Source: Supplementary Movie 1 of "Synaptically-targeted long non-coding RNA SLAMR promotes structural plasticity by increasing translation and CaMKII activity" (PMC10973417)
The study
The authors study SLAMR, a long non-coding RNA found in mouse hippocampal neurons, and ask where it goes in the cell and what it does. For live imaging they use cultured rat primary hippocampal neurons.

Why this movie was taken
To follow the RNA in living neurons with the MS2-MCP system. SLAMR is tagged with 32 MS2 hairpin loops, which are bound by the MS2 coat protein (tdMCP) fused to GFP and carrying a nuclear localization signal. Top panel, labelled MCP alone: a dendrite of a neuron expressing the fluorescent coat protein without tagged SLAMR (control). Bottom panel, labelled MCP:MS2-SLAMR: a dendrite of a neuron expressing both. Neurons are at 15 days in vitro. Spinning disc confocal; contrast appears inverted, so darker means more GFP signal. About 1 frame per second for 5 min, 300 frames, playback 30x real time. Dendrite length shown is 100 µm. Which end faces the cell body is not stated for the movie. No printed clock or scale bar.

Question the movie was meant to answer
How is the GFP signal distributed along the dendrite in each condition, and how, if at all, does it change over time?

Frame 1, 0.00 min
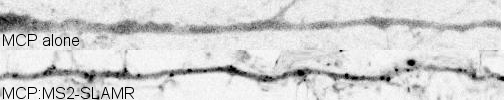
Neurons send selected RNAs far from the nucleus by packing them with RNA-binding proteins into granules, which kinesin and dynein haul along dendritic microtubules and which can pause or anchor near synapses. This experiment asks whether the long non-coding RNA SLAMR behaves that way. Each tagged SLAMR carries 32 MS2 hairpins that gather many copies of tdMCP-GFP onto one molecule, while the nuclear localization signal draws unbound coat protein into the nucleus and so lowers the dendritic background.

In the control dendrite, the coat protein that remains in the cytoplasm has nothing to cluster on, and it fills the shaft smoothly, with more signal mainly where the dendrite is thicker. In the dendrite with MS2-SLAMR, the coat protein is concentrated into many discrete puncta strung along the whole 100 µm, some crowded together at swellings and some at the base of thin side processes, over a fainter continuous shaft signal. The puncta are therefore best read as SLAMR-containing particles, already spread through the dendrite before filming began. Their brightness alone cannot say whether each holds one RNA or several, and a few of the largest could be protein aggregates or vesicles. One frame cannot show whether they are transported, diffusing or anchored; the coming minutes test that.

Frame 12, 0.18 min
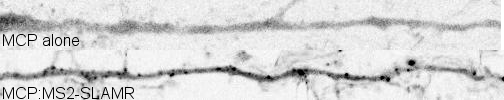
SLAMR particles are already being hauled in both directions along this dendrite, past others that stay put. Most puncta, including the large ones at the swellings and at the bases of the thin side processes, keep their positions over these 11 seconds. That looks more like tethering or confinement than free diffusion, perhaps by actin, microtubules or a local store near synapses, though none of these is labelled.

A minority run. In the left third of the shaft, one particle covers about 5.5 µm leftward, near 0.5 µm/s. It draws level with a stationary neighbour at about 0.11 min and continues beyond it, while the neighbour stays. A second particle follows the same way for about 4 µm, and is the punctum still visible nearby at the end. In the bend beside the central cluster, a third particle leaves a stationary companion and travels about 5 µm in the opposite direction, up to the edge of the cluster. Steady one-way movement over micrometres points to motors on microtubules, but neither kinesin nor dynein is identified.

The control dendrite stays smooth, with only noise-level flicker, so the coat protein alone forms no comparable particles.

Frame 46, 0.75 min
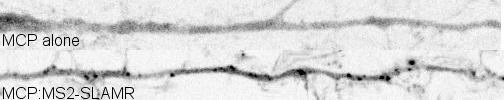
One travelling SLAMR particle now docks, while another passes through the central cluster and keeps going. The leftward traveller slows from about 0.5 to 0.2 µm/s, passes a further stationary punctum, and stops at about 0.53 min on the shaft beside the base of the upright side process. It then stays there, next to a particle already sitting in the neck of that process. Motor release followed by local capture would produce this; a spine or branch point could supply the anchor, but no such site is marked.

The opposite traveller emerges from the central cluster at about 0.27 min and covers roughly 12 µm rightward in this interval, at 0.3 to 0.4 µm/s. It overtakes a long-stationary punctum at about 0.65 min, which briefly makes that punctum look elongated, and is about 2 µm beyond it in the last frame. The cluster and the overtaken punctum stay, so held particles neither stop this traveller nor leave with it.

Most other SLAMR particles remain in place, which strengthens the case for anchoring or confinement, although an immobile aggregate would look the same. The control dendrite still shows diffuse coat protein without comparable particles.

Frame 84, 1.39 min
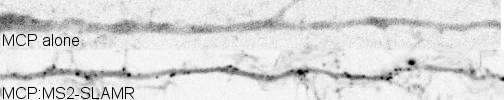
Held SLAMR domains now exchange particles with the traffic. The rightward traveller runs a further 4 to 5 µm at about 0.3 µm/s, reaches a group of stationary puncta by about 1.0 min and can no longer be told apart from them, so it has either stopped there or moved on unseen. A particle at the edge of the swelling left of the central cluster, stationary until about 0.7 min, leaves and runs about 5 µm leftward at 0.4 µm/s before fading into the shaft signal. In the left fifth of the shaft, two or three puncta crowd together at a swelling on the lower side; at about 1.30 min one sets off leftward and one stays. Particles parked in a domain can therefore be remobilised, probably by engaging a motor.

Particles also rearrange without leaving. At the swelling left of the central cluster they crowd into one spot and become a pair about 1 µm apart by 1.07 min; true splitting cannot be told from particles overlapping below the resolution limit.

Off the shaft, a punctum on a fine process fades in place over about 30 seconds, faster than the general slow loss of signal, so focal drift or loosening of the particle fits better than bleaching alone. The control's coat protein remains diffuse.

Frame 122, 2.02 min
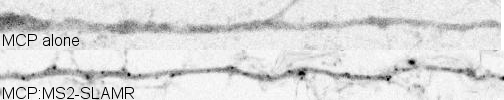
The SLAMR particle that has just left the lower swelling makes a long directed run, strong evidence for active transport. It travels leftward about 11 µm in 38 seconds, passing beneath the swelling with the thin side process without stopping. It averages about 0.3 µm/s, slowing from roughly 0.35 to 0.2 µm/s after the swelling, with no reversal. Free diffusion would be expected to backtrack, so motor-driven hauling along microtubules is likely. Kinesin and dynein both remain possible, since dendritic microtubules have mixed polarity and the cell-body end is unknown.

Other particles move at different speeds and in both directions. Near the right end, one runs about 5 µm rightward at 0.5 µm/s between 1.46 and 1.64 min. Right of the central cluster, a briefer one sweeps about 8 µm leftward in 5 seconds, near 1.7 µm/s, and is lost when it reaches a stationary punctum. A fainter one appears to cover about 17 µm leftward at 1.1 µm/s. Such a spread could reflect different motors, motor numbers or cargo drag.

The particle at the base of the left-hand side process stays put as the traveller passes, and the central cluster also stays, so mobile and held particles share the same dendrite. The control shows no comparable runs.

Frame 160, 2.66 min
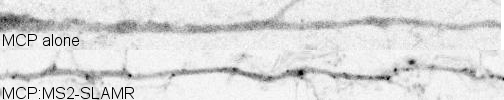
The travelling SLAMR particle now slows, turns around and heads back. It covers about 1.6 µm leftward in the first 6 seconds, near 0.3 µm/s, then drops to roughly 0.15 µm/s. It reaches its furthest point at about 2.37 min, then moves rightward by about 2 µm over the remaining 17 seconds, ending dimmer. In other neurons, RNA granules often reverse because kinesin and dynein act on the same cargo, or because the cargo switches between microtubules of opposite polarity; either could explain this turn. The return is slow, so short runs broken by pauses would also fit. The earlier long run still favours motor transport, but not commitment to one destination.

A fainter particle sets off rightward from near the base of the upright side process at about 2.53 min and covers roughly 7 µm by the last frame, near 0.9 µm/s, while the particle docked beside that base stays. Fast runs in this dendrite therefore go both ways.

The particle at the base of the left-hand side process flickers but stays, and the central cluster holds its place, so most of the visible SLAMR remains confined. The control dendrite's coat protein stays diffuse.

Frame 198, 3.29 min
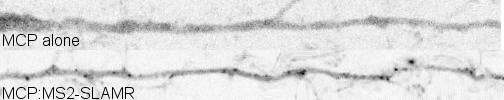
The reversed SLAMR particle completes its return and then parks. It moves a further 2.5 to 3 µm rightward at about 0.2 µm/s until 2.88 min, so the whole return is about 5 µm in 30 seconds, and then stays almost still until the end. It can be followed without a gap, and its steady one-way course favours a motor over diffusion; a granule that detaches from its motor or catches on a local anchor would stop like this.

The fainter rightward particle runs on past the stationary punctum midway along the left half at close to 0.9 µm/s, and is lost as it nears the swelling left of the central cluster at about 2.9 min. The punctum it passes stays.

The central cluster keeps its position but not its form: it becomes irregular, is compact again at 3.19 min, and looks flatter in the last frame. The small punctum 2 to 3 µm to its left fades and reappears. Particles rearranging within a held domain could do this, but focal drift and bleaching may contribute, so SLAMR release cannot be inferred. Most other SLAMR particles stay confined, and the control's coat protein stays diffuse.

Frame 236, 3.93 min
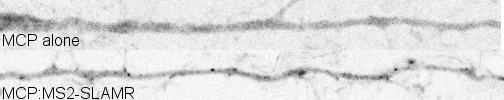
A strong SLAMR particle makes a fast directed run, passing straight through a domain where other particles are held. It becomes distinct in the bend between the central cluster and the swelling to its left at 3.71 min, reaches the swelling at 3.83 min and is well beyond it at 3.93 min. It covers about 7 to 8 µm leftward in 13 seconds, near 0.6 µm/s, without stopping at the swelling. That is about twice the average of the earlier long leftward run by a strong particle and strengthens the case for motor transport, by kinesin or dynein.

The swelling's resident punctum is visible before the encounter, and the two are resolved side by side just afterwards, so the traveller overlapped it rather than collecting it. Held particles therefore do not block traffic.

The traveller may have come from the central cluster. The cluster loses about a fifth of its signal within a few seconds, by about 3.6 min, while the shaft barely changes, and a faint trace leads from within about 3 µm of the cluster to the traveller. A focal shift could also weaken the cluster, so its release is probable at best.

Most other SLAMR particles shift little, and the control's coat protein stays diffuse.

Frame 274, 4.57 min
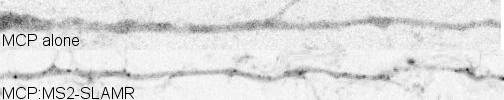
The fast SLAMR particle keeps being hauled the same way, across about a third of the view in this interval. It covers about 7 µm in the first 7 seconds, to 4.03 min, near 1 µm/s, which is hard to explain by diffusion. It then dims, and only a faint trace, moving at about 0.8 µm/s, leads from there to the base of the upright side process by about 4.2 min. A strong punctum emerges on the far side of that base at about 4.27 min and runs leftward at 0.5 to 0.7 µm/s until the end. If this is one particle, it covered close to 29 µm in 38 seconds, with a brief slowing near the base but no clear stop.

The link across the dim stretch is probable rather than certain, because a particle released beside the base would look the same. The particle docked on the shaft there stays throughout, so that one was neither displaced nor picked up; the one in the neck of the process is weakening. About 3 µm beyond the base the traveller overtakes a weaker, slowly drifting punctum at about 4.35 min, again without stopping.

The central cluster stays, fluctuating in strength. The control's coat protein makes no comparable runs.

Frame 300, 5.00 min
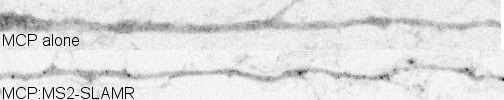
The travelling SLAMR particle is hauled past the left-hand swelling and out of view, which strengthens the case for motor transport. It nears the swelling at 4.57 min, is within its base at 4.63, beyond it at 4.72, and draws level with a slower particle near the left end by 4.78. That is about 10 µm in 13 to 14 seconds, a nearly steady 0.7 µm/s with no reversal, as expected of kinesin or dynein on microtubules. The swelling's resident punctum stays put, so the traveller was not captured there.

The slower particle is the earlier traveller that reversed and parked; it has crept only 1 to 3 µm since. The two lie side by side at 4.78 min and overlap for about two seconds. Then the fast one separates on the far side and reaches the edge of the view at about 4.87 min, while the slower one remains and drifts about 1 µm further left. They passed rather than merged, so two particles in the same stretch of shaft can be in different transport states.

The central cluster and many other SLAMR particles hold position to the end, though most are now dim, while the control's coat protein stays diffuse. SLAMR therefore appears mostly confined, with a minority transported over long distances.

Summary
Neurons deliver selected RNAs along dendrites as RNA–protein particles, which can be held locally or hauled by motors. Here tdMCP-GFP marks MS2-tagged SLAMR as puncta, while coat protein without tagged RNA stays diffuse. At 0.00 min, SLAMR particles already lined the dendrite, including swellings and the bases of side processes. Most kept their places for minutes.

A minority travelled, in both directions. From 0.00 min one particle ran about 12 µm leftward and docked beside the upright side process at 0.53 min, where it stayed to the end. Another ran about 22 µm rightward by 1.0 min, through the central cluster. A third left a held group at 1.30 min, moved about 16 µm leftward, reversed at 2.37 min, returned 5 µm and parked. A fast one ran leftward from 3.71 min, at 0.5 to 1 µm/s, and left the view at 4.87 min; its track is faint near 4.1 min. These speeds and steady courses suggest microtubule motors. The shaft signal fell by about half, fairly evenly along the dendrite, so bleaching probably explains much of the dimming by 5.00 min.

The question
The movie answers the distribution question clearly for these two dendrites. Coat protein alone fills the shaft smoothly and forms no comparable moving particles (all control frames, 0.00 to 5.00 min). With MS2-SLAMR, it gathers into puncta along the shaft (clearest at 0.00 and 0.75 min). A second pair of dendrites from the same study shows the same contrast. Over time, most SLAMR particles remain confined and a few make long directed runs (rightward 0.00–1.0 min; leftward 0.00–0.53, 1.30–2.37 and 3.71–4.87 min).

The mechanism is answered only partly. The motor, the direction relative to the cell body and the RNA number per particle are unknown. No MS2 array lacking SLAMR is shown, and in other neurons such an array on a reporter RNA also moves in dendrites, equally in both directions (PMC6639396), so the movie cannot show that SLAMR's own sequence drives the behaviour.

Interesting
First, travellers usually passed held particles (0.11, 0.65, 3.83 and 4.78–4.87 min), yet one docked beside a side process and stayed over 4 minutes. Particles may differ in motor or anchor binding, or capture sites may be occupied or switched off. I am sure of the passing and the docking, but not of the cause. Two-colour tracking of SLAMR with motors and candidate anchors, before and after local synaptic stimulation, would test this.

Second, held particles can be released: at 1.30 min one of a group departed and another stayed, and the fast traveller may have come from the central cluster, which dimmed by about 3.6 min. Parking may be a reversible state rather than an end point, as reported for another dendritic RNA (PMC6639396). Longer, lower-light imaging that scores each stop and restart would test this, with the soma marked and acute kinesin or dynein inhibition to assign direction.

Third, several particles stayed at the bases of side processes. SLAMR may be held near spines or branch points, but I am unsure what these processes are. Spine and PSD-95 markers in this dendrite would identify them; actin disruption, and endogenous SLAMR FISH to exclude tag-induced aggregates, would test anchoring.

